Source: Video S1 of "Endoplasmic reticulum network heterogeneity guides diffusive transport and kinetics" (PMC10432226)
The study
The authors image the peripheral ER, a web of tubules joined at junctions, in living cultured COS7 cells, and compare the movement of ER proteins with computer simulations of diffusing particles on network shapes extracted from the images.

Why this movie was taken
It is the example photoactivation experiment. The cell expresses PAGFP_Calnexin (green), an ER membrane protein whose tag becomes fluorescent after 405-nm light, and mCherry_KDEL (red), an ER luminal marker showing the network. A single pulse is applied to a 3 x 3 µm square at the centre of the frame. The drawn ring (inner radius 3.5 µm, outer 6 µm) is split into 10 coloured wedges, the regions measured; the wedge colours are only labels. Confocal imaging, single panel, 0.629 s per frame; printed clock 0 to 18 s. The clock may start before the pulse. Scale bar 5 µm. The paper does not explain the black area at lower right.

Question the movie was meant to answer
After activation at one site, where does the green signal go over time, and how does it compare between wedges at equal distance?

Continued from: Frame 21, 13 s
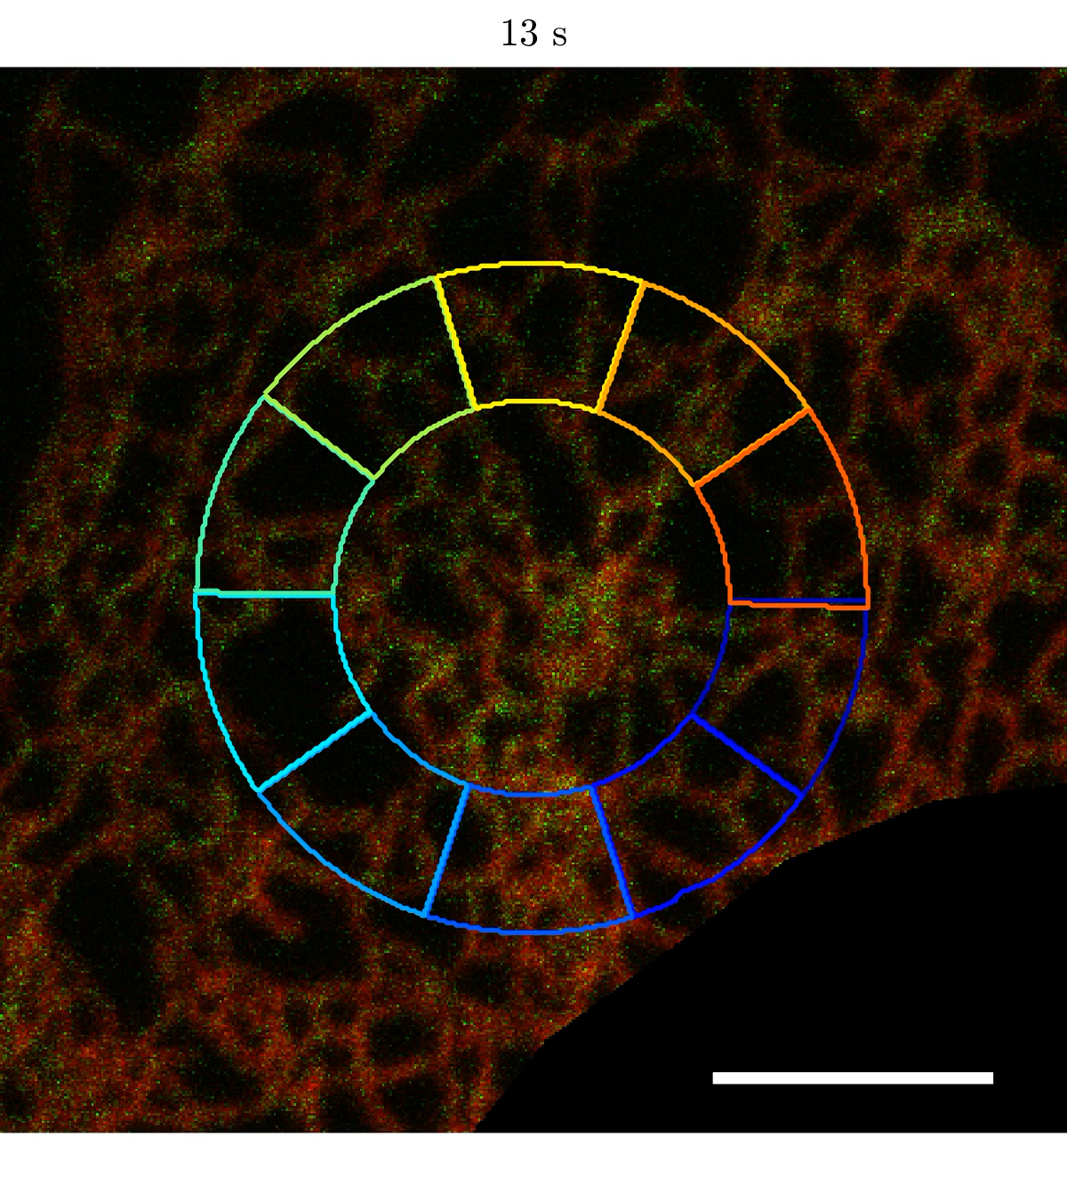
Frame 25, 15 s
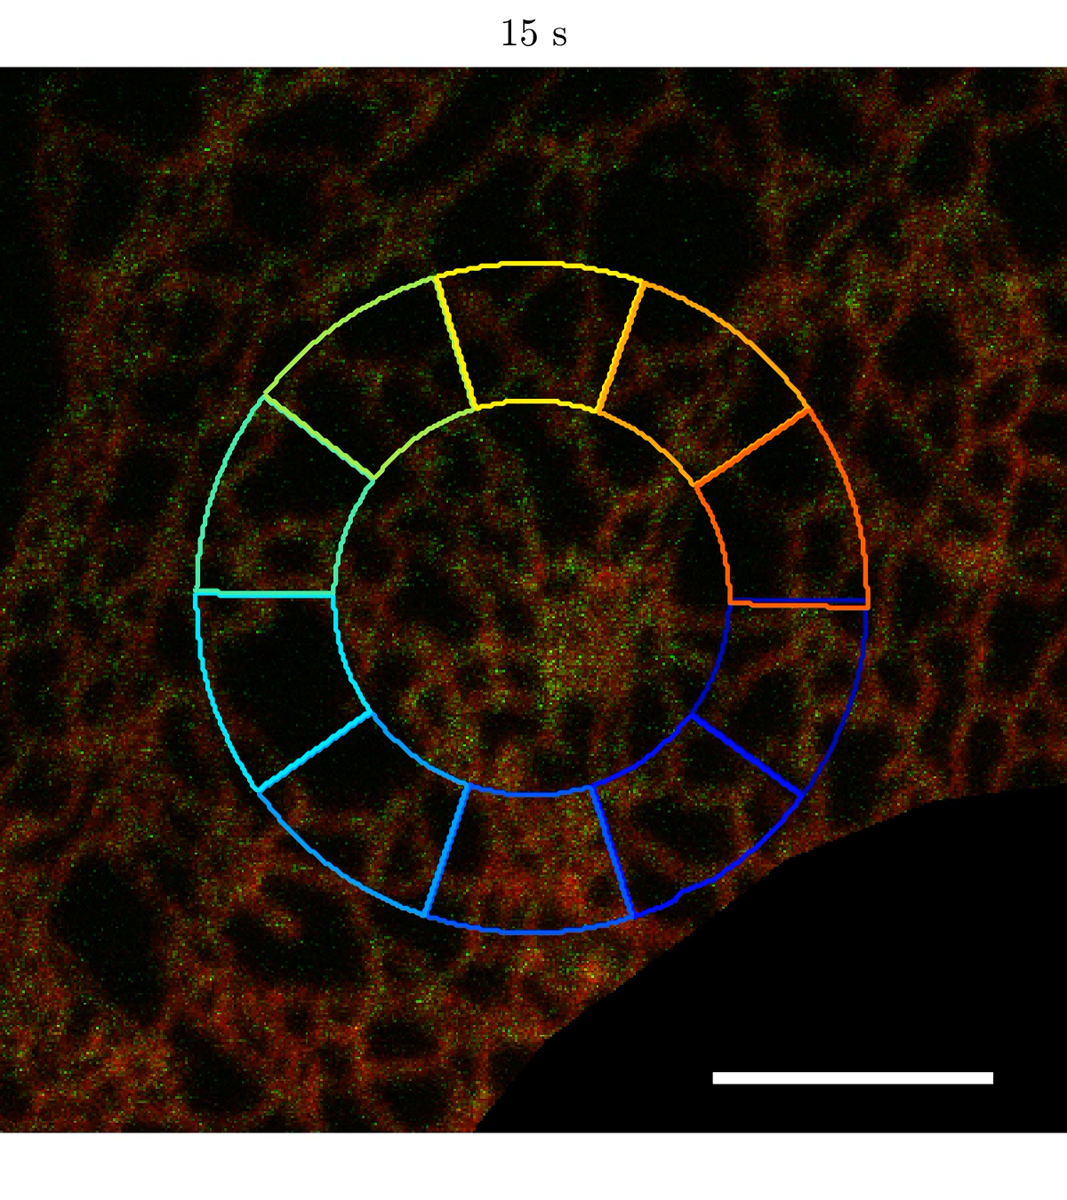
Activated calnexin has flattened into shallow gradients that drive little net movement, but it is not yet evenly spread. Ideal two-dimensional diffusion predicts a peak drop of only about 14% over this interval, which PAGFP's flicker makes hard to resolve. Relative to mCherry_KDEL, PAGFP in the activation square is still about a third higher than in the ring or beyond.

It is strongest in the dense mesh on the side away from the widest gap. There the ER itself changes: between about 13 and 14 s the small cytosolic gaps fill with lumen and the mesh becomes an almost continuous patch, probably packed tubules or a sheet. More membrane per area could help keep that region bright.

The dense patch closes again, most of its small gaps filling with mCherry_KDEL by about 14 s. PAGFP does not build up there: the signal just inside its wedge falls back from its level at 13 s. In the sparse wedge across from the wide gap, PAGFP keeps rising in the outer half while lumen signal also gathers there, so membrane moving in probably carries or receives part of it. The wide-gap wedge remains nearly empty, and the blind-ended tubule persists, so the larger layout is stable while fine routes rearrange.

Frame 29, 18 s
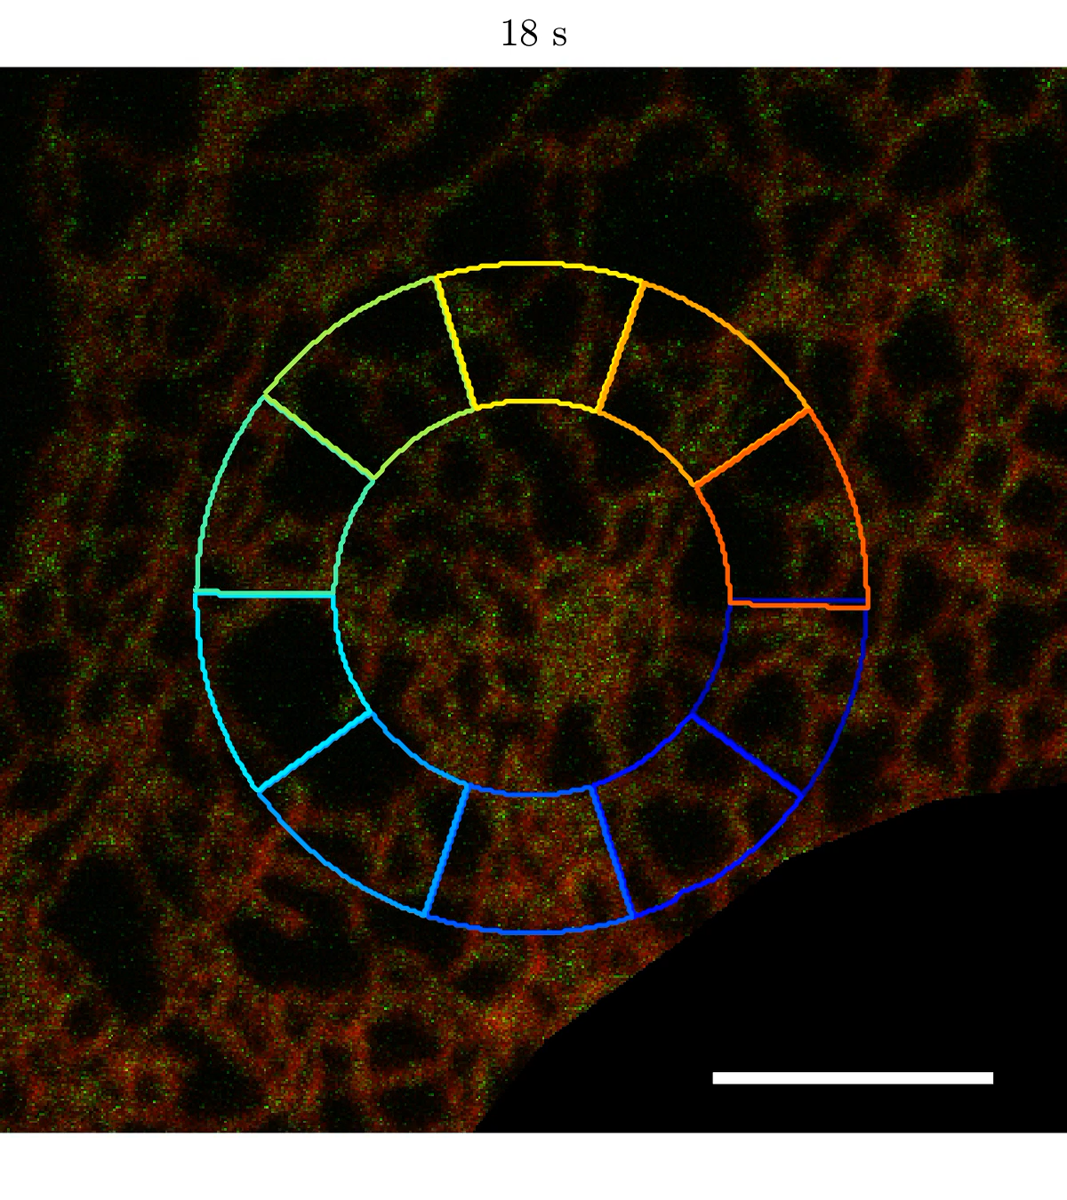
Activated calnexin is still relaxing slowly outward, and a small excess remains around the activation site. PAGFP there flickers on a slight downward drift through 18 s, which continued dilution or bleaching could explain. The dense patch carries at least as much mCherry_KDEL as this central mesh but proportionally less PAGFP. Extra ER alone therefore probably does not explain the bright centre, although a luminal marker only approximates membrane area.

The sparse wedge across from the wide gap is the one part of the ring still clearly gaining, and by 18 s its PAGFP is over 40% above the pre-pulse level. Its mCherry_KDEL also rises while the rest of the field fades, as the small polygon in its outer half thickens and partly fills with ER. Calnexin is therefore arriving late and together with new membrane, so the gain cannot be credited to diffusion along fixed tubules alone.

The dense patch stays mostly closed this time, with scattered PAGFP but no clear build-up. In the wedge between it and the wide gap, tubules reshape a small polygon, while the wide gap and blind-ended tubule persist. Wedges at equal distance thus offer calnexin very different amounts of membrane and connections.

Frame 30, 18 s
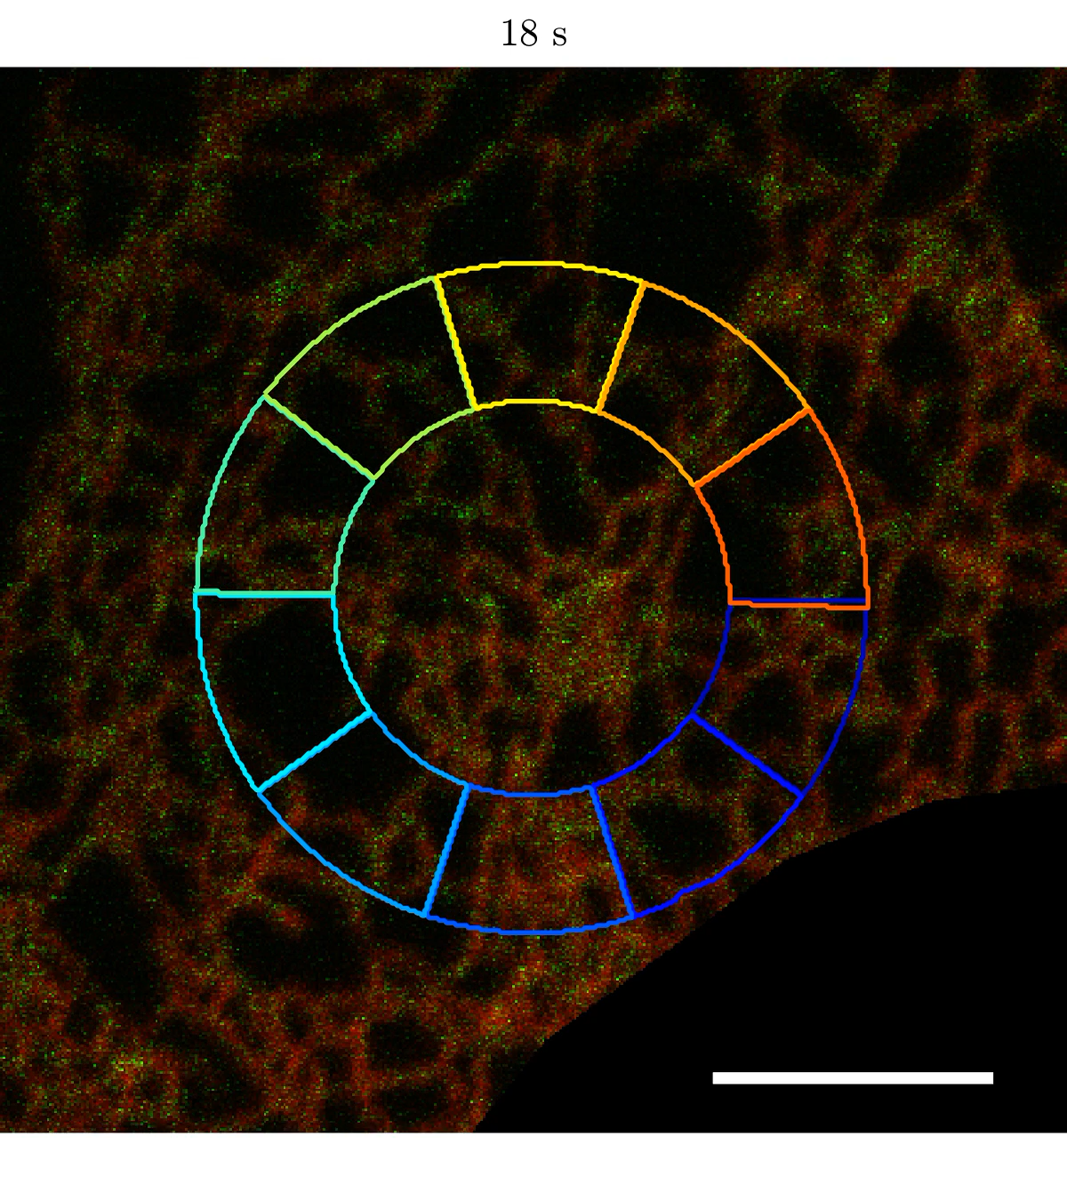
Activated calnexin does not redistribute measurably between these two frames, which both fall within the same clock second. At the assumed 0.5 µm²/s, each molecule would still wander about 1 µm in one frame interval, but with such shallow gradients, exchange in opposite directions nearly cancels. Ideal two-dimensional diffusion predicts a peak loss of only 3 to 4% per frame, below the PAGFP flicker. The small excess in the central mesh remains, so the cohort has probably not fully equilibrated.

The ER also keeps its layout: the wide gap, the blind-ended tubule and the small polygon beside the dense patch all persist, and the slight changes in the patch's gaps are too small to call another opening. Overall, the movie supports calnexin spreading and diluting through a connected membrane whose amount and routes differ among wedges. The fine-meshed and dense-patch sides gained signal within 2 to 5 s, whereas the sparse wedge across from the wide gap gained only after 10 s and the wide-gap wedge little at all. The movie does not separate diffusion from small contributions by tubule motion.

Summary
The peripheral ER of this COS7 cell is a continuous network, so membrane-bound calnexin must travel along tubules and around cytosolic gaps. At 0 s PAGFP is only faint speckle. By 0.63 s the pulse has created a bright cohort of activated calnexin, already extending beyond the nominal square through fast diffusion, stray activating light or both. From 2 to 5 s the central peak fades while PAGFP enters the ring, whose average rises by almost a fifth and then stays level. From 5 to 18 s the cohort dilutes more slowly as its gradients flatten and signal climbs beyond the ring, but a central excess remains. The central decay fits two-dimensional diffusion at roughly 0.3 to 0.4 µm²/s averaged over the network, although bleaching may contribute and flow is not excluded. mCherry_KDEL dims by about 40%, so bleaching is likely in that channel. The broad network persists, but a dense patch opens around 7 s, largely closes by 8 to 10 s, opens again at 11 to 14 s and then mostly closes. The central mesh becomes nearly continuous from about 14 s, and ER gathers in a sparse wedge late in the movie.

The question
Largely answered for this cell. Activated calnexin spreads outward along the ER but reaches equidistant wedges at different times. The fine-meshed wedge, joined to the site by a thick strand, rises by 2.5 s; the dense-patch wedge and its neighbour by the masked area rise by 4 to 5 s; others rise more slowly. The sparse wedge opposite the wide gap gains only after 10 s, in its outer half and together with incoming ER, and the wide-gap wedge gains little in absolute terms. In the paper's simulation of diffusing particles on this network (Video S2), the fine-meshed wedge is also among the best supplied and the wide-gap wedge the least. Total signal partly reflects how much membrane each wedge holds, and the changes are small against pre-pulse background, possible bleed-through and bleaching, so the exact order of intermediate wedges is uncertain.

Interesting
1. The dense patch opens and closes twice within 18 s, with gaps in different places. In other COS-7 cells, super-resolution imaging shows holes in ER sheets appearing and vanishing within seconds, and dense tubule matrices that look like sheets (PMC6314542); either could change calnexin's routes. Confidence in the change is moderate to high, since sharpness elsewhere is constant. Fast super-resolution volumes with a membrane marker would identify the structure.

2. A PAGFP excess persists in the central mesh at 18 s, although the dense patch has at least as much lumen marker. The mesh is nearly continuous by then. Calnexin may leave slowly through few exits, or be held by binding partners; incomplete diffusion may suffice. Confidence in the excess is moderate, in retention low. Compare a non-binding membrane protein, simulations on this network and single-molecule tracking.

3. PAGFP far from the pulse rises by roughly a tenth, and later with distance: the ring gains from about 2 s, 6 to 8 µm from about 4 to 6 s, and beyond 9 µm only after about 9 s. That delay fits the leading part of the cohort arriving, and simulated particles also reach beyond 9 µm. Activation by imaging light should begin everywhere at once, so it is less likely, but not excluded. Confidence is moderate. Movies without a pulse would test it.

